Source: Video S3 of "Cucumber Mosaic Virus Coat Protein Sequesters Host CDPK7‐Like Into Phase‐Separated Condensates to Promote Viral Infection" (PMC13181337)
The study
The authors look for Nicotiana benthamiana proteins that bind the CMV coat protein (CP), and examine how CP and one host kinase, CDPK7-like, behave together in leaf cells and as purified proteins.

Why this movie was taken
It is the live-leaf FRAP (fluorescence recovery after photobleaching) test, in which a laser bleaches fluorescence and the region is then followed over time. N. benthamiana leaves transiently express CP and CDPK7-like, each fused to one half of YFP (BiFC), so signal (shown green) appears where the halves have come together. The authors call the bright structures condensates. The signal cannot separate movement of already formed complexes from new pairing of YFP halves. Single confocal view, 120 frames; the printed clock runs from 0 to about 5 min 2 s (about 2.5 s per frame if evenly spaced). Scale bar 20 µm. The bleached spot and the time of bleaching are not marked in the frames supplied or stated in the text.

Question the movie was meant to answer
What happens to the fluorescence of a bleached structure over the minutes after bleaching?

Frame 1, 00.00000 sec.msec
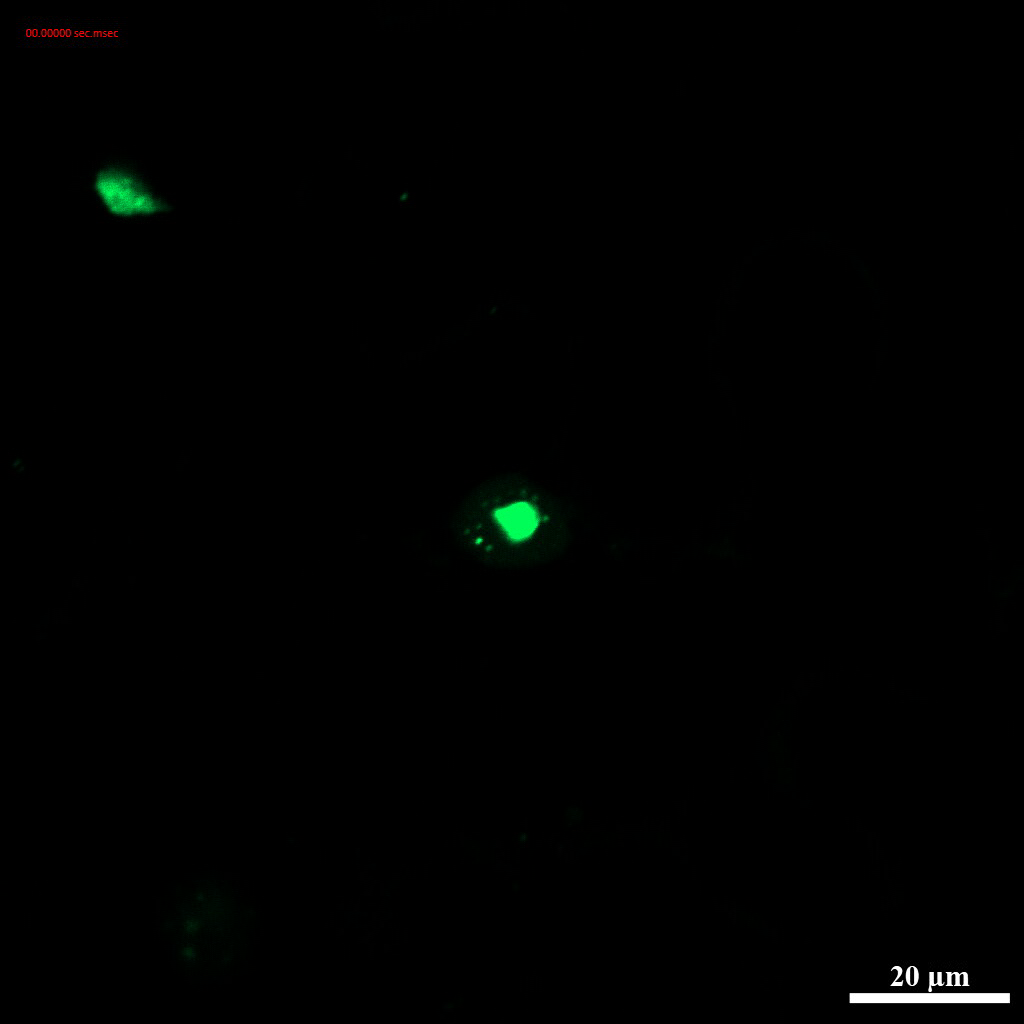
These are living *N. benthamiana* leaf cells in which CMV coat protein (CP) and the host kinase CDPK7-like each carry half of YFP, so fluorescence marks where the two have come close enough for the halves to join. CP normally packages viral RNA and supports viral spread; calcium-dependent kinases generally turn calcium signals into phosphorylation. Neither activity is read out here.

The paired proteins are strongly concentrated rather than spread evenly through the cells. In the central cell they fill a dense, angular body about 5-6 µm across, with roughly micrometre-sized puncta around it, all within a faint oval zone about 13 µm long. That oval is probably a nucleus, and the large body could be nucleolar or a separate condensate, but no marker settles this. Another cell region holds a mottled patch about 9 µm long, and a fainter oval contains dim puncta, so the amount and arrangement of complex differ between places.

Bleaching will test whether fluorescent complexes exchange with their surroundings. BiFC pairing is usually almost irreversible and newly joined YFP matures slowly, so fast recovery would favour movement of existing complexes. No structure is identifiably bleached yet, and the central body is saturated, which could hide modest losses.

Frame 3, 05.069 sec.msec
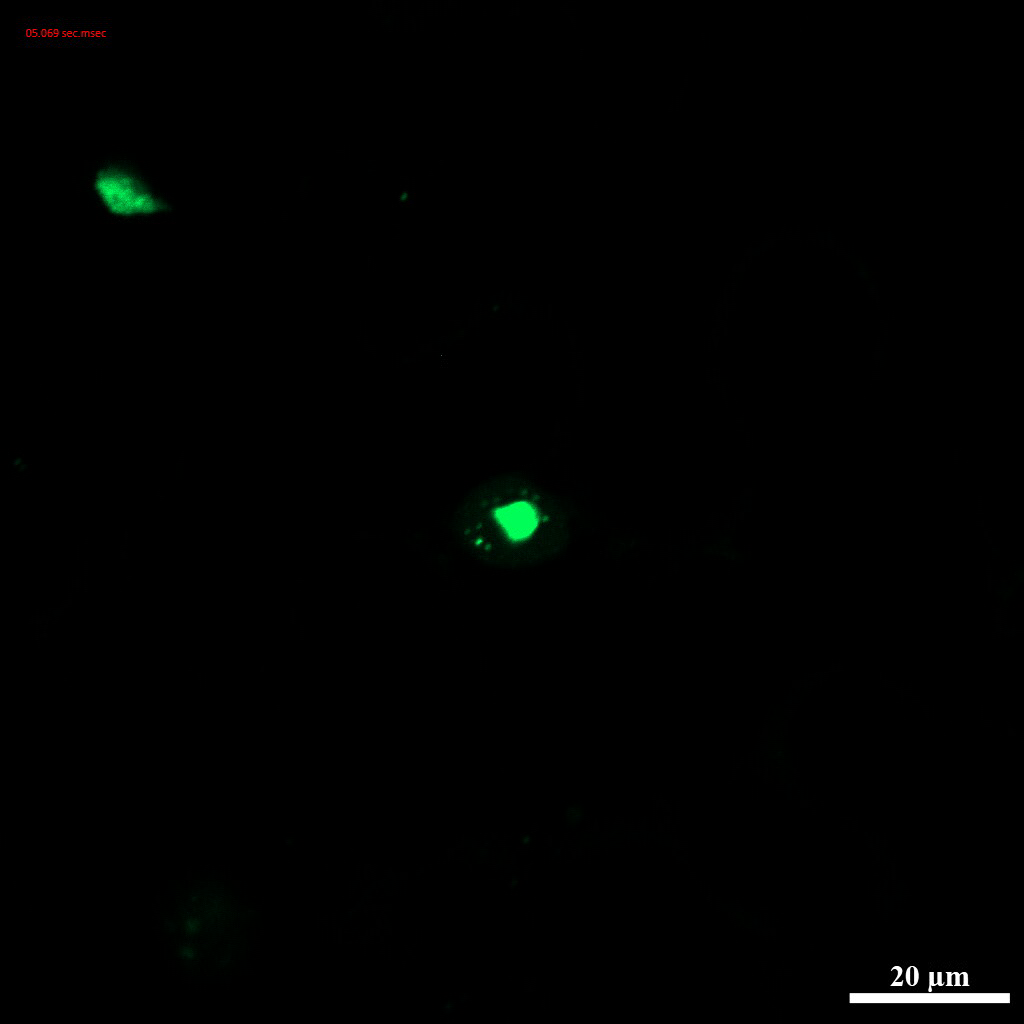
The CP-CDPK7-like complexes keep essentially the same distribution over these 5 s, and no structure shows the abrupt, local loss expected from a bleach. The dense body keeps its angular outline, and the surrounding puncta stay separate, shifting by no more than a few tenths of a micrometre. Freely diffusing particles of this size in a watery fluid would typically wander a couple of micrometres in that time, so the puncta are probably held by a crowded or structured surrounding. That fits the suspected nucleus but does not prove it.

Stable shapes do not mean the molecules inside are fixed: complexes could be exchanging at equal rates in and out without altering the fluorescence. The mottled patch in the other cell region, which is less saturated than the central body, also holds its brightness, so routine scanning causes little obvious fading so far. This interval therefore probably serves as a pre-bleach baseline.

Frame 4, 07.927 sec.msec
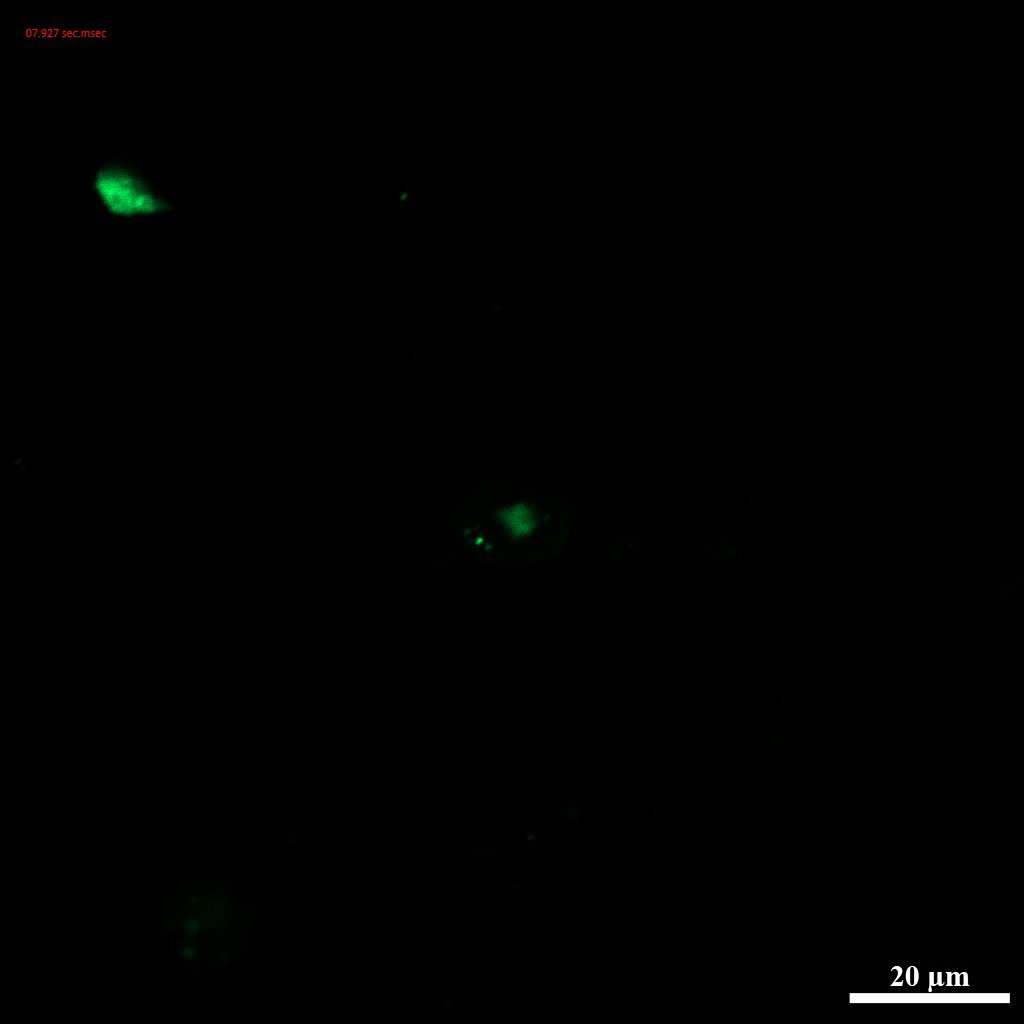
The bleach has now hit the central body: between these two frames its CP-CDPK7-like complexes go from saturating signal to a dim remnant with the same angular outline. The molecules are almost certainly still there, with their YFP light-inactivated. Dissolution would be unlikely to spare the shape, and the mottled patch elsewhere holds its brightness, ruling out a general drop in detection. The 5 s baseline reading therefore stands, although saturation beforehand means the true loss exceeds the apparent one.

Puncta above the body have vanished and the one beside it is barely visible, whereas the brightest punctum on the far side persists, so the bleached area probably reached past the body's edge. The oval's diffuse signal also dims, either from stray laser light or because mobile complexes passed through the beam.

Because the whole body was bleached, substantial recovery would need fluorescent complexes from outside it, and that nearby supply is now reduced. Recovery cannot yet be judged from this one post-bleach frame.

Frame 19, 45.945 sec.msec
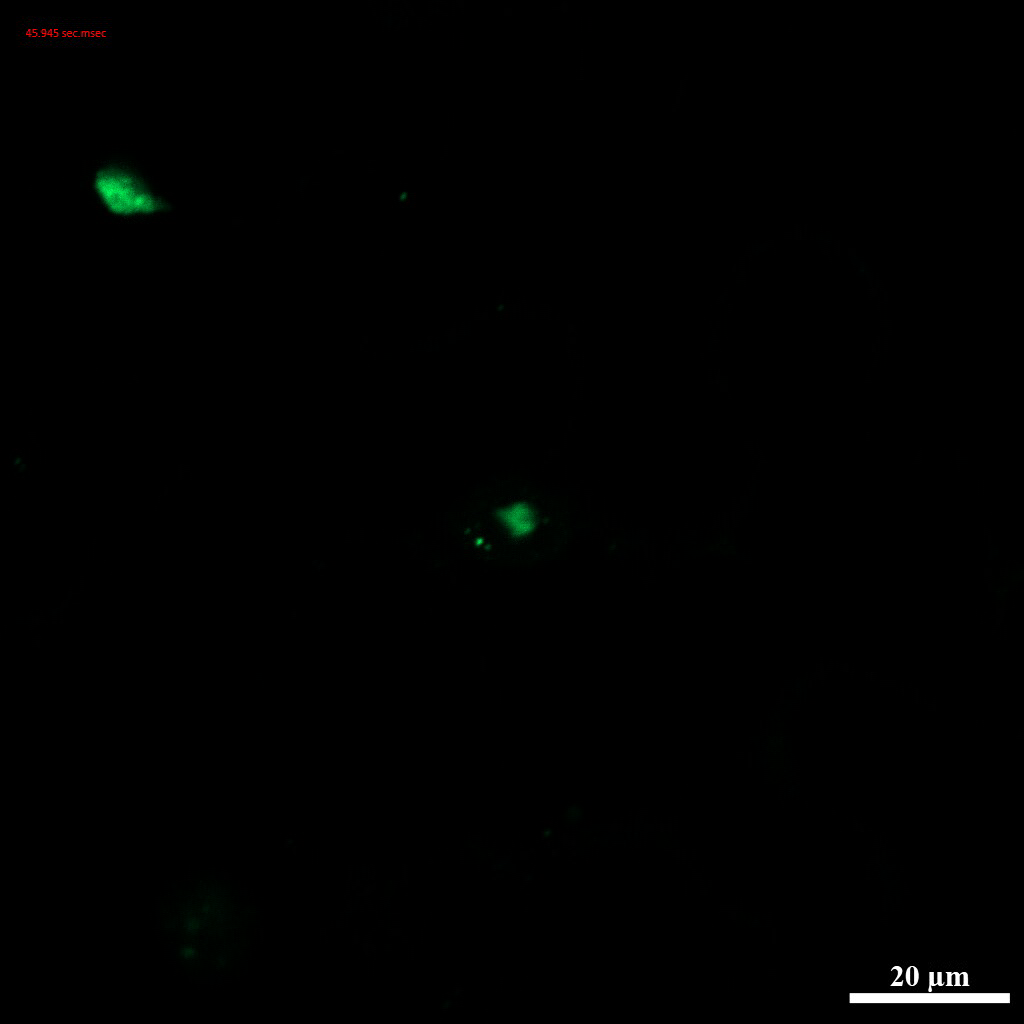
The bleached body is regaining fluorescence: over these 38 s its CP-CDPK7-like signal rises by about half from the dim remnant, with nearly half of that gain in the first 8 s and a steadier climb after. It stays well short of its saturated starting state. The mottled patch elsewhere loses only a few per cent, so this is a local recovery. The outline remains angular, showing that the body can brighten without visibly fusing with puncta or rounding up.

The likeliest cause is exchange, with unbleached complexes entering from the surrounding oval or from out-of-focus parts of the body. The oval's diffuse haze dims a little further, but what it loses is less than a tenth of what the body gains, so draining the visible haze alone cannot supply the recovery. New YFP pairing is probably too slow to contribute much; in related split fluorescent proteins the chromophore takes tens of minutes to mature (PMC5871787).

The signal rises across the whole body with no bright rim moving inward, so either incoming complexes mix quickly inside, or some bleached YFP is returning from a reversible dark state. GFP switches this way over seconds (PMC4169462), which would fit the quick start better than the later climb. My earlier claim that recovery needs outside complexes overlooked that second source. The puncta lost above the body have not clearly reappeared.

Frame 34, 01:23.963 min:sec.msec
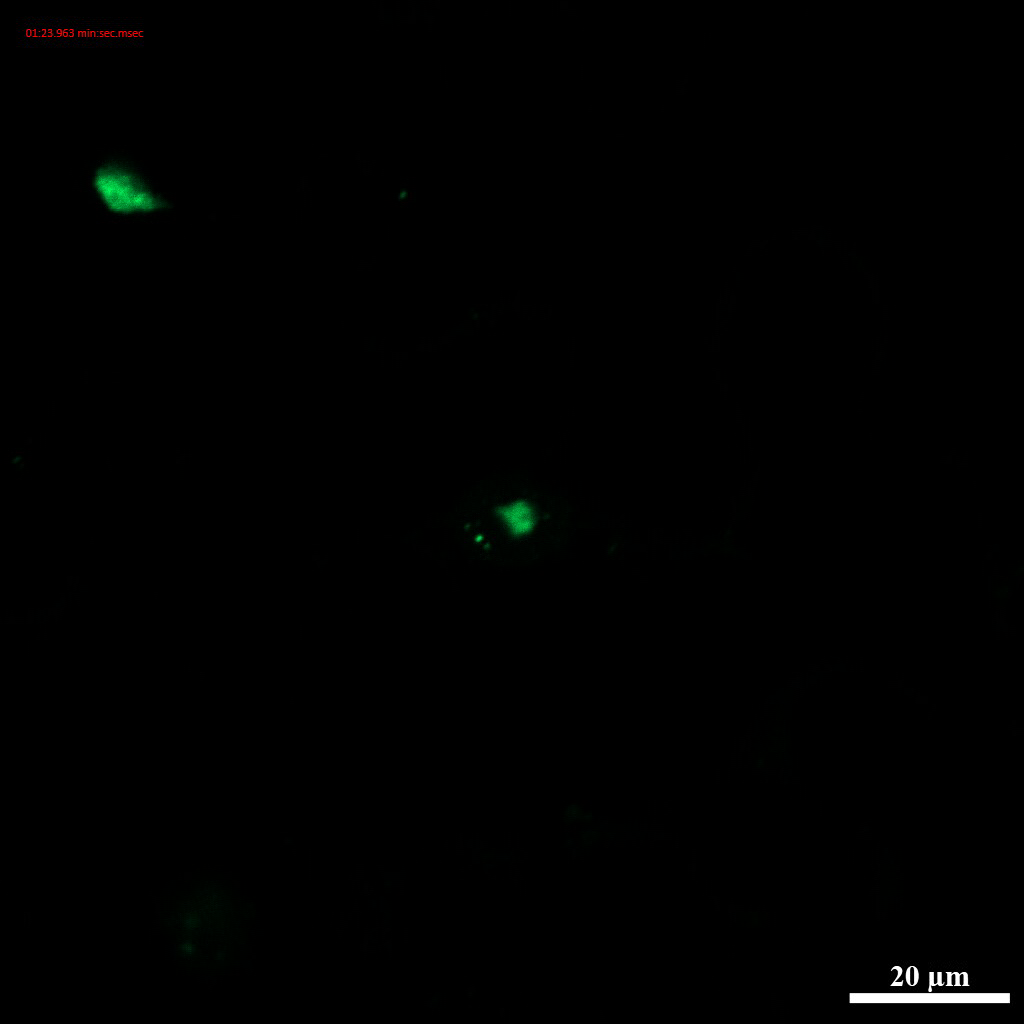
The bleached body keeps recovering: over these 38 s its CP-CDPK7-like signal gains about another fifth, slower than just after the bleach but at close to the steady pace that followed. It remains well below its saturated starting level. The mottled patch elsewhere loses only about 2%, so routine scanning costs little signal here and the rise belongs to the body.

A quick start followed by a steady climb suggests two processes. The first could be fast exchange or YFP leaving a reversible dark state. The second is probably a slower step, such as bleached complexes unbinding inside the body, or fluorescent ones arriving from a surrounding pool that is sparse after the bleach. The oval's faint haze does not fall while the body gains, so it is not being visibly drained; anything it supplies must be replaced, perhaps from above or below the focal plane.

The neighbouring puncta keep their arrangement and the brightest shows no clear loss, so they are not obvious donors. Neither they nor the angular body fuse or round up, which suggests slowly relaxing, perhaps gel-like material or outside confinement.

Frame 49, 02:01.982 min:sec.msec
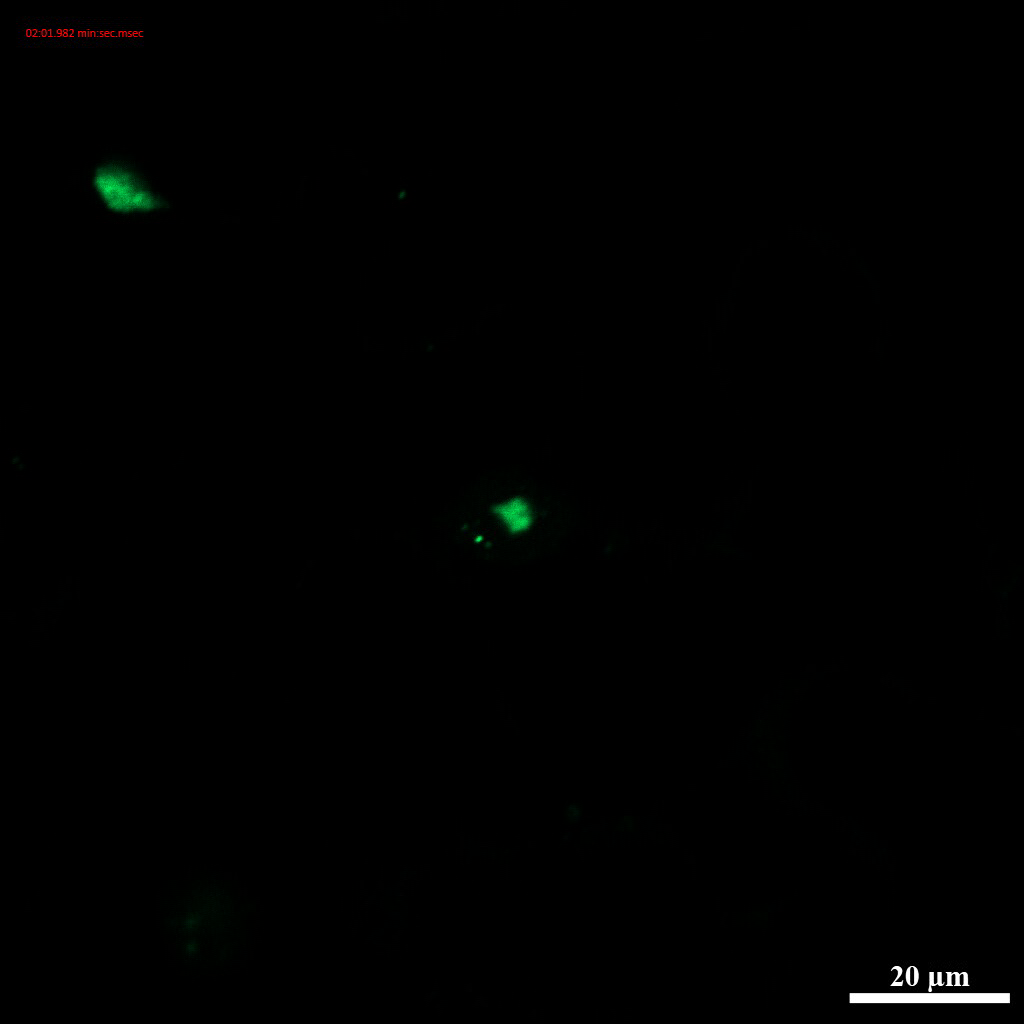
The bleached body is still recovering at an almost unchanged pace: over these 38 s its CP-CDPK7-like signal rises by about a sixth, yet stays below its starting level. The mottled patch elsewhere dims by about a tenth over the same time, so scanning or a slow focus change is now costing signal, and the body gains against that loss. A steady climb with no levelling off shows that no limit set by immobile complexes has been reached; release, delivery or a gradual change of focal plane could each pace it.

The body itself shifts by about half a micrometre relative to the brightest neighbouring punctum while keeping its angular shape. The dimmer puncta move slightly in other directions, a pattern that would fit a small rotation or tilt of the oval as a unit, and cytoskeletal forces commonly move plant nuclei this way.

Well outside the oval, a very faint punctum follows a thin strand of cytoplasm. It creeps about 2.5-3 µm over some 25 s, runs about 4 µm in the next 5 s, then pauses for the last 8 s. That stop-and-go travel suggests actomyosin-driven streaming in a living cell, and it contrasts with the confined puncta beside the body.

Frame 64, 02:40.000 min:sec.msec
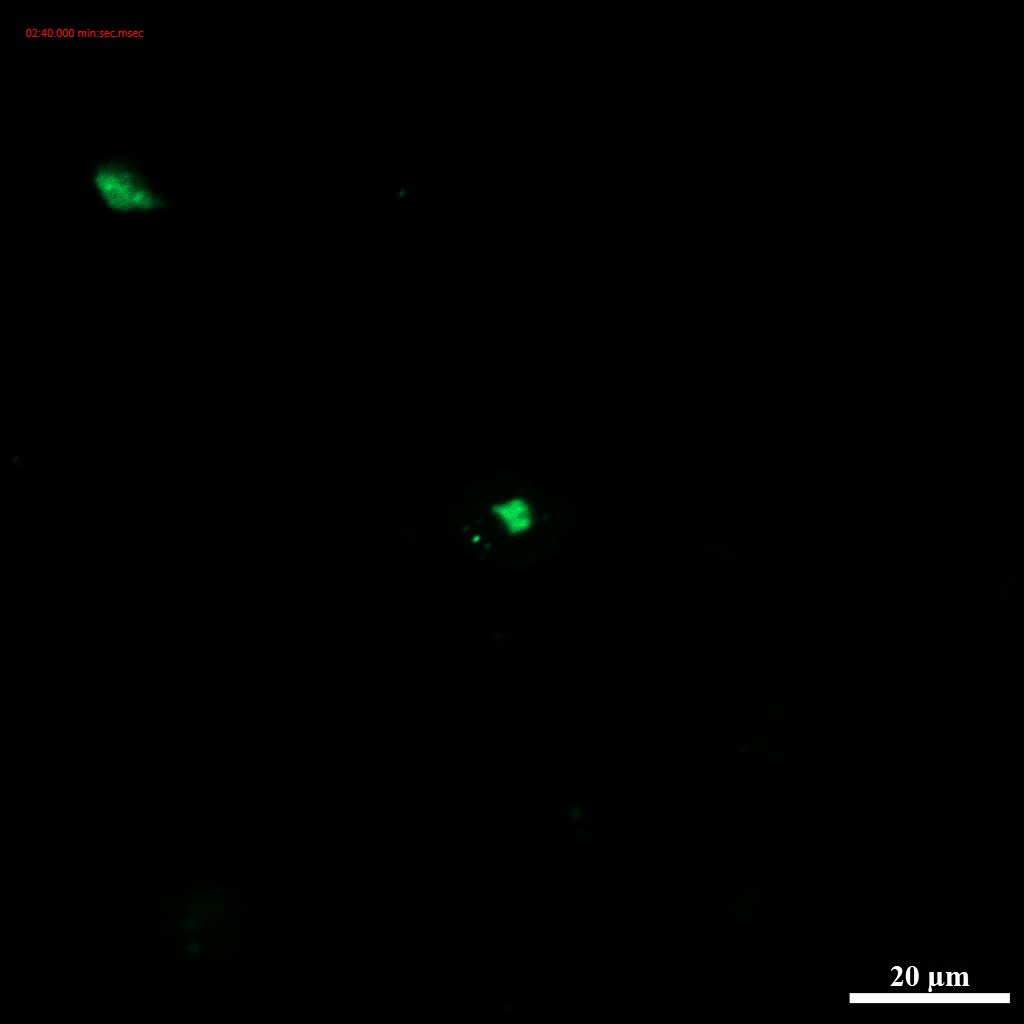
The bleached body goes on recovering: over these 38 s its CP-CDPK7-like signal rises by about another 15%, while the mottled patch dims by about 12%. The climb has barely slowed since the first minute, which suggests one slow, sustained process such as gradual release of bleached complexes and their replacement by fluorescent ones. Because the patch loses signal meanwhile, greater detection sensitivity cannot explain the gain, although a slow change of focal plane could raise one structure and lower another.

The body keeps its angular outline, and the puncta beside it remain separate. The brightest punctum moves only about 0.2 µm relative to the body, so the surroundings hold both in place.

Outside the oval, the punctum that had paused on the cytoplasmic strand sets off again, covering about 7 µm in the first 23 s and brightening before it is gone within the next 5 s, probably out of the focal plane. Its path continues the earlier one, so it is probably the same particle carried by cytoplasmic streaming. Another isolated punctum stays nearly put throughout, so cytoplasmic particles here differ in mobility.

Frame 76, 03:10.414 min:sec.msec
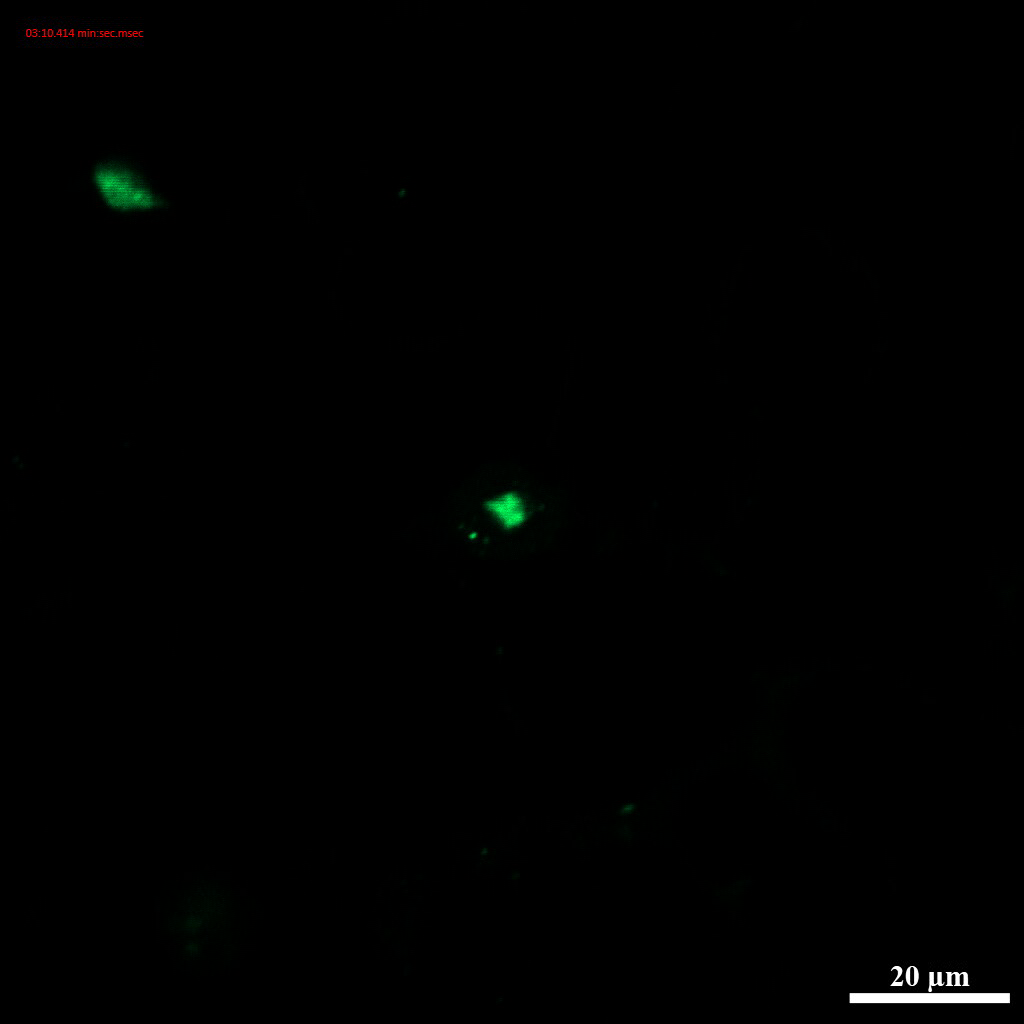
The bleached body continues its slow recovery for most of this interval, its CP-CDPK7-like signal rising by about a tenth in 28 s while the mottled patch dims by several per cent. It then dips slightly in the last view, when the body is moving and scanning stripes cross both structures, so the dip probably does not mean lost complexes.

Position changes too. Much of it in the last 5 s, the body moves about 1 µm, and its surrounding puncta go broadly the same way by smaller or slightly different amounts. The mottled patch stays nearly in place, so this is local motion rather than stage drift. The small punctum beside the body, hardly visible since the bleach, becomes clearer as the body moves. The oval probably shifted and tilted as a unit, as a nucleus pulled by the cytoskeleton could, bringing that side into focus. The body kept its angular shape without fusing to a punctum.

In the cytoplasm, one faint punctum creeps about 3.5 µm over 25 s, then covers nearly 3 µm in the final 5 s. This persistent, accelerating travel favours actomyosin-driven transport over diffusion. Whether the same forces moved the oval is unknown.

